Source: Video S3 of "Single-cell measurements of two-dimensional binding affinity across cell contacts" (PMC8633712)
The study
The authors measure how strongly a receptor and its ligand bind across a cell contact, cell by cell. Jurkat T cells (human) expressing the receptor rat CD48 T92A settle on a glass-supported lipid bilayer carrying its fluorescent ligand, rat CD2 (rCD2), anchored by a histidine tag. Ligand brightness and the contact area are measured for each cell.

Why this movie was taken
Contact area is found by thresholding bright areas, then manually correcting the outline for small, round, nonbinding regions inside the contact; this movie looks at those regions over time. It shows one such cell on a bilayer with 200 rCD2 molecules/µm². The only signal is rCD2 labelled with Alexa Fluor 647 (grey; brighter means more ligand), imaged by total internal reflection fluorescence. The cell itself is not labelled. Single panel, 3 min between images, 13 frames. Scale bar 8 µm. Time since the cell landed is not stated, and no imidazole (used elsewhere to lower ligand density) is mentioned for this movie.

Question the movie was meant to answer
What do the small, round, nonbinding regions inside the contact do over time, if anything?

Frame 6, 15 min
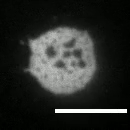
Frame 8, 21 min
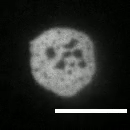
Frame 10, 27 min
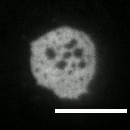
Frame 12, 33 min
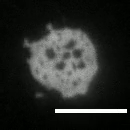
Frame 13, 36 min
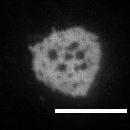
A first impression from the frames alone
Nonbinding regions approach to a fraction of a micron and separate again instead of fusing. The frames show two reversals. The strip between the middle patch and its large far-side neighbour is dim at 21 min and nearly fully bright at 24 min. The strip between the middle patch and the region beneath it is dim around 21 min and wide and bright at 36 min. Fluid pockets under rim tension would be expected to merge once joined, and a pair did merge at 9-12 min. Later encounters that fail suggest a short-range barrier. My guess is bound CD48-rCD2 packed in the strip, cortex attached above it, or tall molecules that cannot cross it. The rims may behave like a weak emulsion stabilised against coalescence.

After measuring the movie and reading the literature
Gaps between unbound pockets narrow, then reopen
Under one T cell, the thin bound strips between neighbouring unbound pockets dimmed and brightened again five times over half an hour, and ordinary wobbling of pocket edges can account for this without a barrier to merging.

What cannot be tested comes first. A barrier to merging would need pockets known to touch and still part, or a measure of gap height or cortex. This movie has one cell, one ligand channel and 3 min between frames, so the cause is untested.

What is seen is solid. The contact is a bright sheet of bound rCD2 with a few dark unbound pockets. Across the five close pairs I count five dim-then-recover episodes in four. The strip between the middle pocket and its large right neighbour falls to 0.73 of plateau at 15 min and 0.70 at 21, returning to 0.86 each time. The strip to the pocket below stays at 0.74-0.79 from 21 to 30 min and is 0.97 at 36. Noise is 0.02-0.03. Strips change in opposite directions in the same frame, and extra blur explains about a quarter of the 21 min dip. Both dips at the right neighbour are single, blurrier frames, which weakens them somewhat.

"Approach" is mainly a change of outline: centres barely move. Contact is not shown. After blur, an intact strip 0.2 µm wide and a wider strip breached by a small neck look alike, near 0.7.

The barrier idea gets mixed evidence. For it, all five dips between large pockets recovered. Against it, a small satellite at lower right moves toward joining from 27 to 36 min (0.85 to 0.63), the middle and top pockets were joined at 6 min and then separated, and rims facing a neighbour fluctuate as much as rims facing away (median 0.35 and 0.36 px). Random gaps with the measured spread narrow and recover without joining in 40-86% of runs, with closure expected in under 5%. That null borrows its spread from the same data, so it shows only that no barrier is needed. My commitment is slow rim fluctuation of largely pinned pockets, about 55%; real opening and rebinding, about 25%.

Elsewhere, one of 60 tracked pairs in one Video S1 cell reverses, and none of 14 in the other or 18 in Video S4; the tracker misses some visible cases.

The paper calls these regions dynamic and suggests fluctuations or trapped undulations; Figs 1-3 and S1-S3 plot no gaps or mergers. That is also the nearest known account. Theory of fluctuating domains with line tension (PMC3157351) fits the ordinary reading. The paper's own references on nonbinding regions were not opened. What is left as new is a small measurement in one cell.

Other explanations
1. The strip really opens and rebinds, or a small unbound spot appears in it (about 0.25). For: a 0.33 µm strip breached by a 0.11-0.22 µm neck gives 0.74-0.65, the same as an intact 0.2 µm strip at 0.73; M-T joined then parted; dim spots occur in the plateau, though rarely (0.7% below 0.75). Against: dips recur in the same strips. Cannot be separated from the leading account here.

2. A short-range barrier stops fusion: packed bonds, cortex or tall molecules (about 0.12). For: 5 of 5 dips between large pockets recovered, and M-L holds at 0.74-0.79 for 9 min. Against: satellite joining (1), M-T already joined at 6 min, facing rims no quieter than others, chance gaps suffice. Untested: height, cortex, CD45, true contact.

3. Focus, noise or compression (about 0.08). Against: opposite changes in one frame, added blur explains about a quarter of the 21 min dip. For: M-R dips are single, blurrier frames.

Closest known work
Nearest: PMC8633712 (source, opened): same movie, regions called dynamic, fluctuations or trapped undulations suggested. Left as new: only the measured narrowing and reopening of particular strips, in one cell.

PMC3157351 (opened in passages): theory of membrane domains with line tension, potential barrier and shape fluctuations. Differs: long and short complexes; the passages read describe no pair meeting and parting.

PMC4361759 (opened in passages): T-cell TIRF, transverse fluctuations of about 67 nm, rare lateral shifts of a few tenths of a micrometre. Differs: microvilli tips, seconds.

PMC7859345 (opened in passages): same CD48 Jurkat and rat CD2 system, CD45 excluded from contacts; no pocket dynamics in the passages read.

PMC8488633 and PMC7820804 (opened, word search): nothing on pockets found.

Not opened: the source's references on nonbinding regions (26, 27, 32, 41, 42) and fluctuations (17). Searches cover titles and abstracts only.

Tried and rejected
Focus as sole cause: extra blur lowers M-R only to 0.82. Noise: 0.02-0.03 per saddle. Pockets approaching as bodies: centre distance does not follow strip brightness. Clean merger at 9-12 min: pockets of 27 and 8 px become one of 59 px and total deficit rises 26.8 to 35.6, so growth accompanies it and joining falls between frames. Repulsion at facing rims: no difference, 0.35 and 0.36 px. Independent jitter alone: does not give the multi-frame dips of M-L and R-Q. Script count of 7 episodes: cut to 5 after removing a split dip and a shared path. Blur as a way to tell intact from breached strips: it cannot.

